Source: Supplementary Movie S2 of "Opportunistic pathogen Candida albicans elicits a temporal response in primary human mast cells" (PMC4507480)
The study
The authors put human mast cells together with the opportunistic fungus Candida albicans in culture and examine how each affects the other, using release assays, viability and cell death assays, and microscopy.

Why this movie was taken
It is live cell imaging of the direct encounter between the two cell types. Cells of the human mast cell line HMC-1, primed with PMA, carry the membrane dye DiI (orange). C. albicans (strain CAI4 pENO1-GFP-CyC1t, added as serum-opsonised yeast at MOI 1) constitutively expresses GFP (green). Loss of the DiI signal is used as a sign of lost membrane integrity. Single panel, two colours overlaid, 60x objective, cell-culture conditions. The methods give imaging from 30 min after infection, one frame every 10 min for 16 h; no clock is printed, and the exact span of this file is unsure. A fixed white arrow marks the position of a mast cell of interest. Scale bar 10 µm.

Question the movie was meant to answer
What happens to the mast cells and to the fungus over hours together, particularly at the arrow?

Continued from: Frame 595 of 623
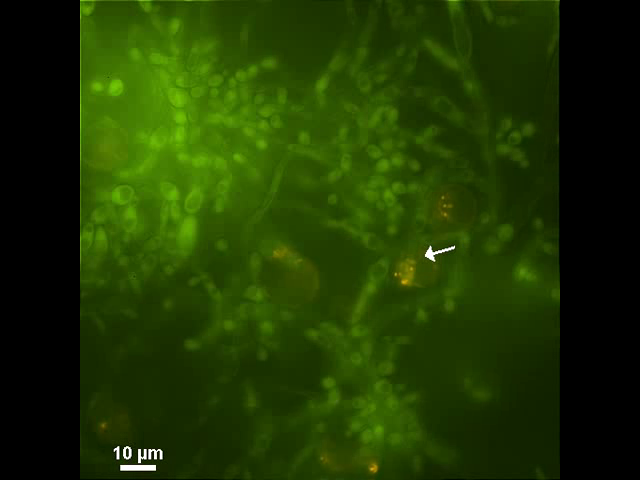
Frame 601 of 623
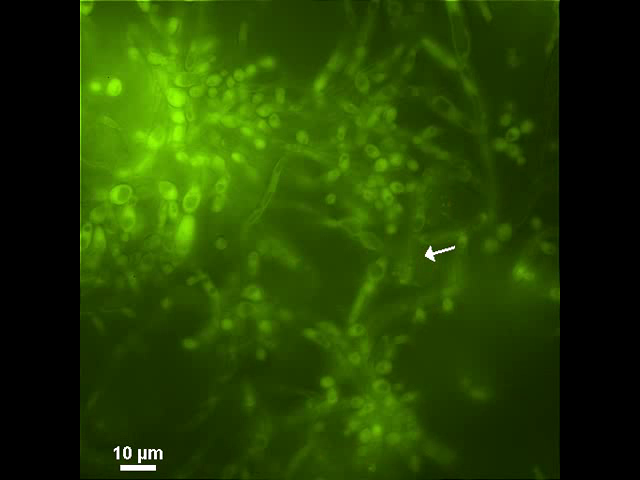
The mast cells have probably not ruptured here, even though DiI disappears from all of them, including the arrowed host. The loss happens in a single step, just as GFP and the background haze jump up. It also takes the isolated lower cell, which has no obvious fungus on it. Separate cells failing from fungal attack should lose membrane at different times, so this is most likely a lapse of the DiI image, and host integrity cannot be judged now.

Faint granules remain in the GFP channel where the arrowed host and its upper neighbour had their DiI vesicles, suggesting the vesicles are still in place. They are probably dye bleed-through or autofluorescence, which weakens my earlier use of such light as a sign of fungus inside the host.

*Candida* shows no clear growth. Brighter GFP reveals thin cytoplasm around large vacuoles in yeast and in a slender filament, consistent with largely quiescent cells that still keep sealed membranes.

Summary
Mast cells can engulf opsonised yeast, while *Candida* counters by growing. Each picture is held for six file frames, so at one picture per 10 min the movie spans about 16.7 h. Times run from the first picture. At the start, two dim yeast lie apparently inside the arrowed mast cell. They stay unbudded while free yeast bud (frames 1–73, to 2 h). By frame 121 (3.3 h) the internal fungus has deformed the host edge. It regains GFP by frame 157 (4.3 h) and buds outward by frame 181 (5 h). By frame 253 (7 h) GFP-channel light fills the host's interior. By frame 271 (7.5 h) the host has collapsed from a round cell to a wedge about 10.5 µm tall, and it never re-rounds. Free cells form mostly elongated, pseudohyphal chains, also with round buds, and fill the field.

From about frame 373 (10.3 h) growth nearly stalls, with large vacuoles and dimmer GFP. DiI fades and returns in all mast cells repeatedly, through frame 571 (15.8 h), so those losses are not lysis. At frame 601 (16.7 h), the last picture, DiI vanishes everywhere as GFP and haze jump.

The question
The movie answers this partly. For the fungus it is clear: *Candida* is not contained. It multiplies outside the mast cells and, after probable uptake, grows out of the arrowed one (frames 121–271). Growth slows later, but nothing shows killing, and cytoplasmic GFP persists at frame 601. For the arrowed mast cell, outgrowth is followed within hours by lasting collapse of its outline (frames 253–283), while its central neighbours keep closed rims far longer. This is the best sign of fungal damage, but death is not proven: DiI stays in its vesicles and parts of its edge to frame 595, and dye left in membrane does not show that a cell is alive. The host edge and the free-standing cell's rim also soften late (frames 493–571). The DiI loss at frame 601 meets the study's dye criterion, but it is shared by all cells, matches earlier reversible lapses and has no later picture to test it. One optical plane also leaves uptake probable rather than certain.

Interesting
First, the internal yeast lag and stay dim, then brighten as they grow. The phagosome may temporarily acidify or starve them; in macrophages, growing hyphae damage the phagosome membrane and its acidity is lost as a result (PMC6134096). I am fairly sure of the lag in this one host, but unsure of its cause. A pH-sensitive fungal reporter with LysoTracker, with and without bafilomycin, would test it.

Second, the fungus emerges about four hours before the host collapses. The membrane may first stretch and then fail; in macrophages, piercing by hyphae, pyroptosis and the toxin candidalysin all contribute to lysis (PMC6189146), and expulsion without lysis also occurs (PMC3430864). Confidence in the collapse is good, but in its cause low, because rim continuity at the exit site was unclear and the GFP-channel fill has several explanations. Confocal z-stacks with a membrane-impermeant DNA dye, a galectin-3 reporter for phagosome rupture and an outside-only fungal stain would separate these.

Third, growth plateaus with vacuole expansion, and the best-followed filament gained constrictions and side branches, so it was not a true hypha. Crowding, nutrient depletion or mast cell products could be responsible. I am moderately sure of the slowdown, since defocus hides growth. *Candida* alone, fresh medium and mast cell-conditioned medium, with septum staining, would distinguish these.

